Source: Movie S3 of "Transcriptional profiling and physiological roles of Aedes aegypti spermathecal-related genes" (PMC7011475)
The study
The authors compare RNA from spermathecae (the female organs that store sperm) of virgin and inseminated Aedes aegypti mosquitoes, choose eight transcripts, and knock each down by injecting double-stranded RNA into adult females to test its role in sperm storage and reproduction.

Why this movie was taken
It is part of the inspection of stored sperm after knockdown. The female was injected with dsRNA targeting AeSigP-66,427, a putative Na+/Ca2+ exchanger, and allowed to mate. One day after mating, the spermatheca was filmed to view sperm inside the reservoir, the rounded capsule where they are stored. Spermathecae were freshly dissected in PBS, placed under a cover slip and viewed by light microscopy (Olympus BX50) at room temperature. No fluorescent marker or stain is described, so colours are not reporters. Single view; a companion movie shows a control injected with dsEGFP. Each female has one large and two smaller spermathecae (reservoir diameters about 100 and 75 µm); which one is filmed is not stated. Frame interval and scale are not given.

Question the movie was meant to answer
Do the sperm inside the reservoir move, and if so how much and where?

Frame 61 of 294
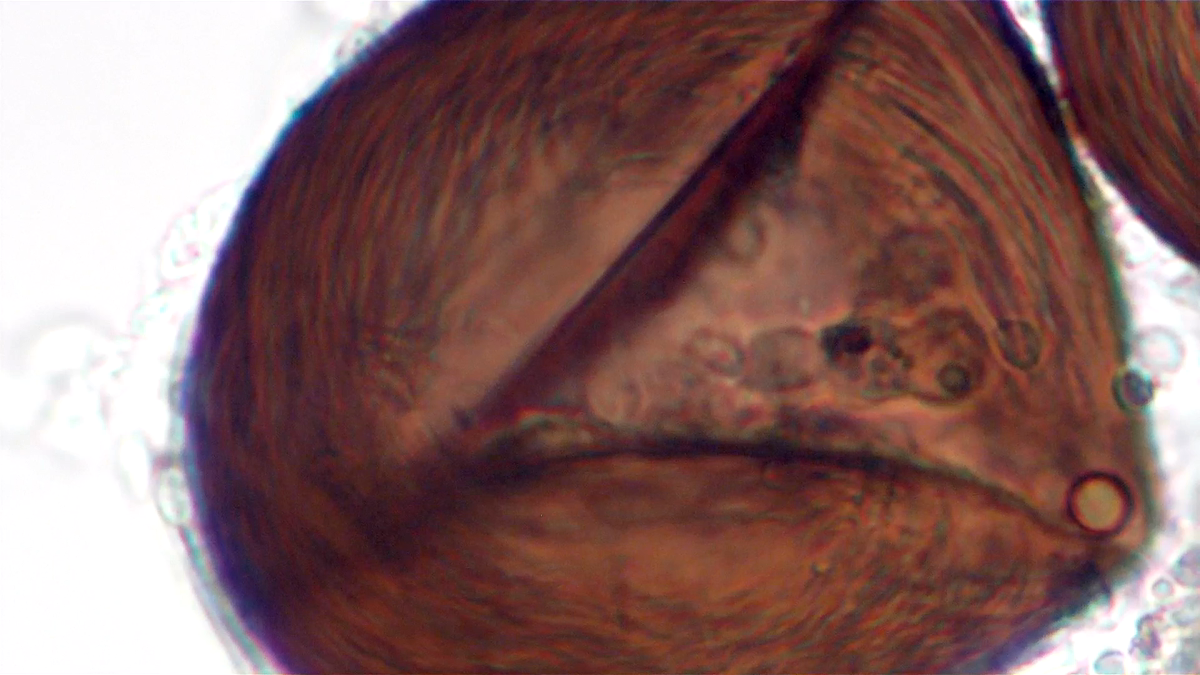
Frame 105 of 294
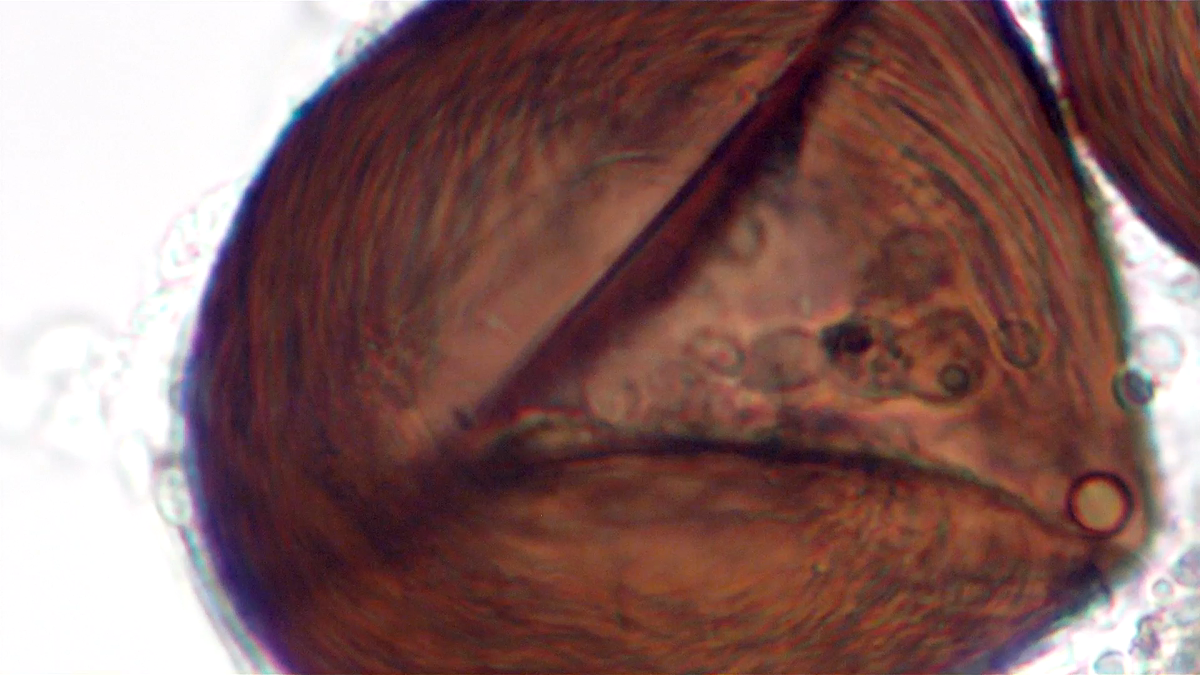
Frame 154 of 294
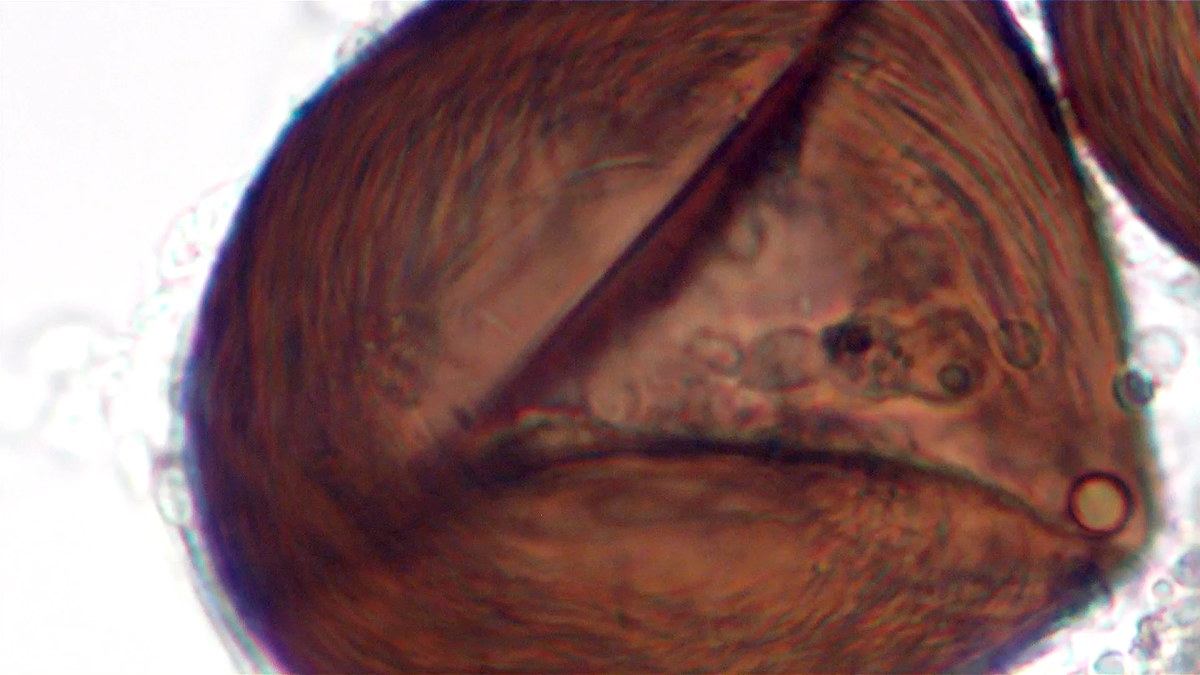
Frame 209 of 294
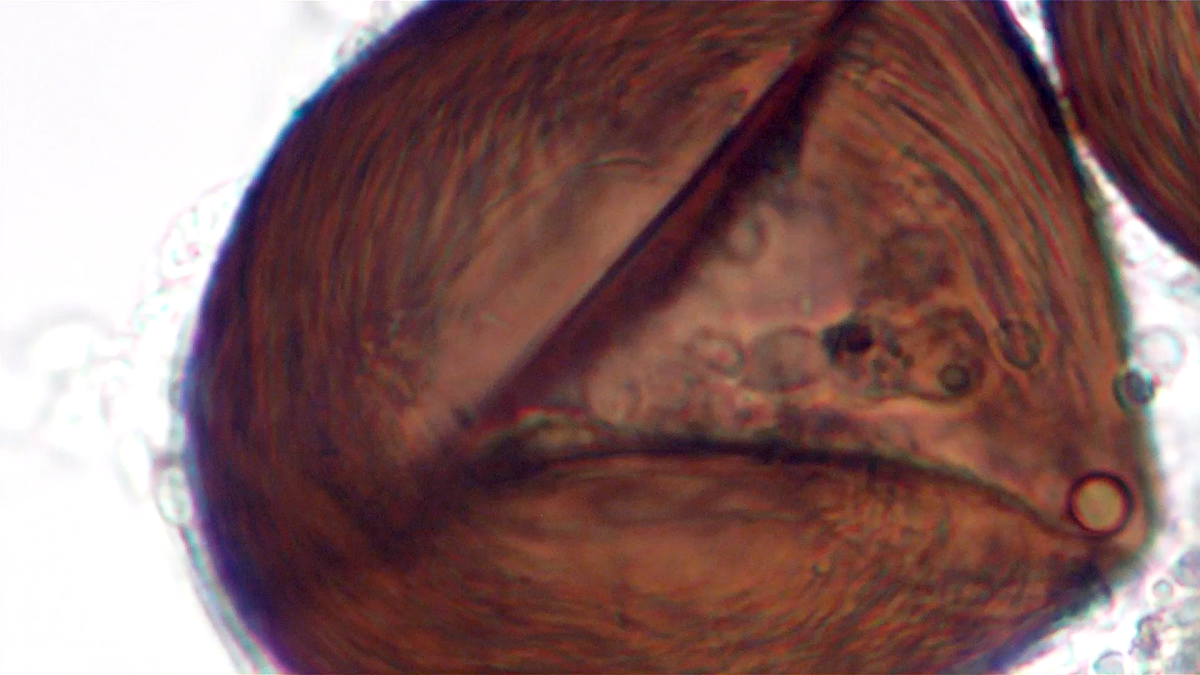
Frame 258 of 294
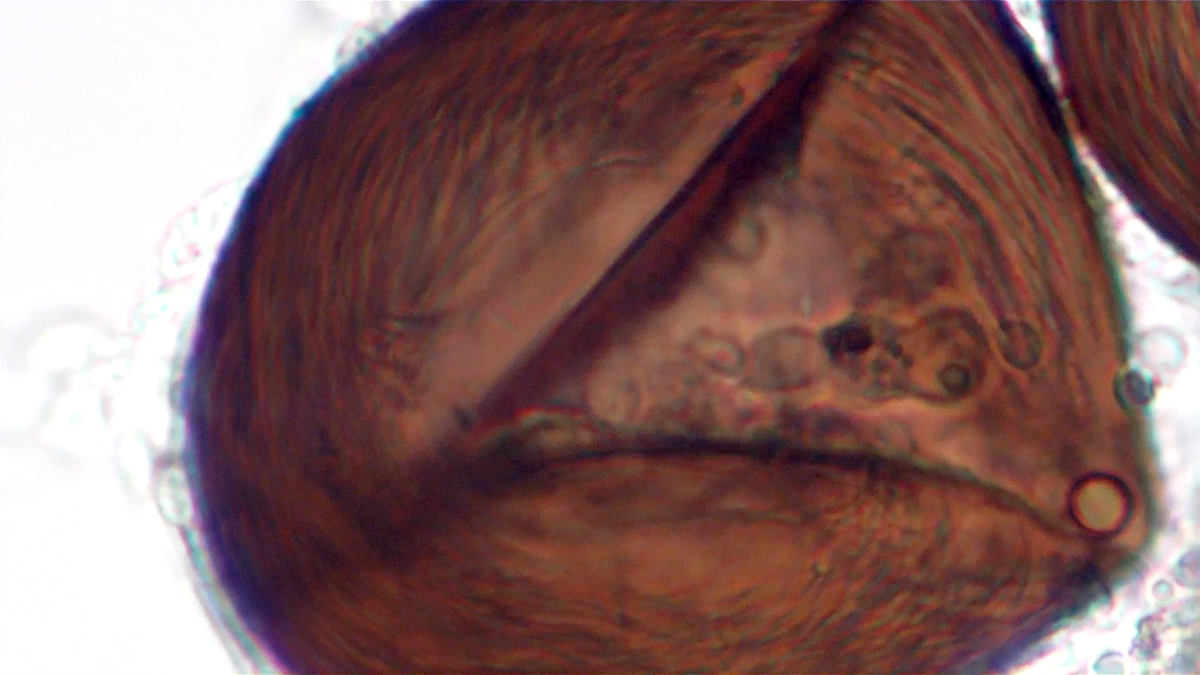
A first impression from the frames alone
The beat rate changes twice, each time near a shift of the mark on the fold. In the frames, the arc's cycle lengthens between the dips at about 121 and 137, as the dark mark slides toward the meeting point of the creases (about 126 to 133). It shortens again after about 219, when a mark reappears at the fold and slides back (about 216 to 245). The slow beat thus roughly matches the time the mark is displaced. The notes treat the two events separately and say the mark does not follow the beat cycle by cycle, but it could still set the rate. Aedes sperm (about 250 µm) are long enough to reach both sites. My inference is that the arc and the mark are parts of one flagellum or of entangled flagella, so that shifting a bend along the fold changes free length or load and hence rate. Two coincidences in one film are weak statistics, and the earlier slide at about 93 to 98 came without slowing. If the true beat is fast relative to the frame rate, aliasing could turn a small frequency change into a large apparent one.

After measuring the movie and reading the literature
Stored sperm's beat slows while mark is displaced
In one film of one mosquito sperm-storage capsule, a beating sperm or bundle slowed by about half for six beats, the same six during which a dark mark on a nearby wall fold was displaced; whether one affects the other is untested and chance remains the likelier reading.

The tests that would prove a link are missing or went against it. No other movie offers the same geometry; continuity of the two structures cannot be seen; the beat-by-beat coupling test found nothing but could detect only movements of 3-5 px; and a search of the whole field shows that matches of this kind are common.

Mosquito sperm lie coiled and crowded in a hard capsule. Here the capsule is creased, and a sperm or bundle beats as a sharp arc in a clear gap by the oblique crease. I tracked it, and a dark mark on the outer part of that crease, through all 294 frames.

The first reader's timing is right. From frame 31 to 121 the arc beat every 8-12 frames, then six beats of 15-18 frames (121 to 219), then mostly 9-11. The mark stepped at 93-97, again at 126-133, stayed displaced until 215 and slid back at 216-223. All six displaced beats are slow, and none of the short beats is displaced. No time shift fits better (p=0.045, the floor). The mark starts to move just before each expected change. The slow beats lengthen in the return and dwell, hardly in the fall, as restraint might do; that is inference.

Timing artefacts are unlikely: no drift, a regular 30-frame marker and no locking to compression. Aliasing cannot be fully excluded.

Several results weaken the link. Three of 16 undisplaced beats are also long, one of them doubtful because of a half-dip. The first step, at 93-97, brought no slowing. Graded mark position correlates only weakly. Of 4,231 blocks, just three strongly match the slow spell, all beside the mark, which is in its favour; yet five of the 22 time shifts give three or more such blocks somewhere, so chance is about 0.23 after allowing for the choice of feature. The shift is about 5 µm by my scale, little against a 250 µm sperm.

The paper scores motility by eye and reports only a reduction; its figures and supplements that I opened plot no beating. Culex sperm are known to switch waveform under chemical control, and mouse sperm released from attachment kept their rate. What is left as new is one reversible, counted rate change inside a spermatheca.

Seen: a slow spell and a displaced mark that coincide, in one animal. Untested: cause and mechanism. I put coincidence at about 55% and a mechanical link at about 30%.

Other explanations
1) Mechanical link, about 30%: a shift along the fold adds load or restraint, lengthening the return stroke. Seen: matched timing, mark moving slightly first, only rise and dwell longer. Untested: any force, contact or continuity. Against: the exceptions above, and a shift of only about 5 µm (my scale, from a 75-100 µm reservoir), small against a 250 µm sperm. That mark and arc are one flagellum: within this, about 10%, no evidence. 
2) Common cause (wider rearrangement, or intrinsic change), about 12%. For: a second dark line reaches the mark at about 215-222, and the arc's own shape changes near 102. Against: no rate change elsewhere, but no other clear oscillator exists to show one. 
3) Artefact, about 3%. Against: regular 30-frame marker, no compression locking, sharp well-sampled waveform. Aliasing is not fully excluded as capture rate and exposure are not given.

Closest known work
Nearest opened: PMC9934393: Culex sperm with a double-wave beat and kinase (Erk) controlled switching between waveforms. Same: mosquito sperm change beat mode. Differs: chemical control, no storage organ, fold or load. 
PMC4354980 (opened): mouse sperm tethered then released; little or no change in beat frequency. Same: attachment against rate; differs: opposite outcome. 
PMC7011475 (opened): this movie; reduced motility only. 
Abstracts only, not opened: PMC11285820, PMC8159377, PMC6197291 (fluid or load and beating). 
Left as new: a counted, reversible change of beat rate in one sperm or bundle inside a mosquito spermatheca, alongside displacement of a nearby mark. Nothing matching was found in titles and abstracts.

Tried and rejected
Cycle-by-cycle coupling: no significant link in frames 31-92, 99-124, 172-214 or 239-294, but added signals of 0.7-2 px were missed too and only 3-5 px were found, so this null is uninformative for small coupling. The earlier r=-0.90 in 135-157 spans ~1.4 beats, and r=0.39 in 1-90 vanished with the cleaner filter; neither is relied on. Also rejected: drift, dropped or duplicated frames, compression locking. Not possible: an independent oscillator as internal clock, a repeat in other movies, showing physical continuity of arc and mark.

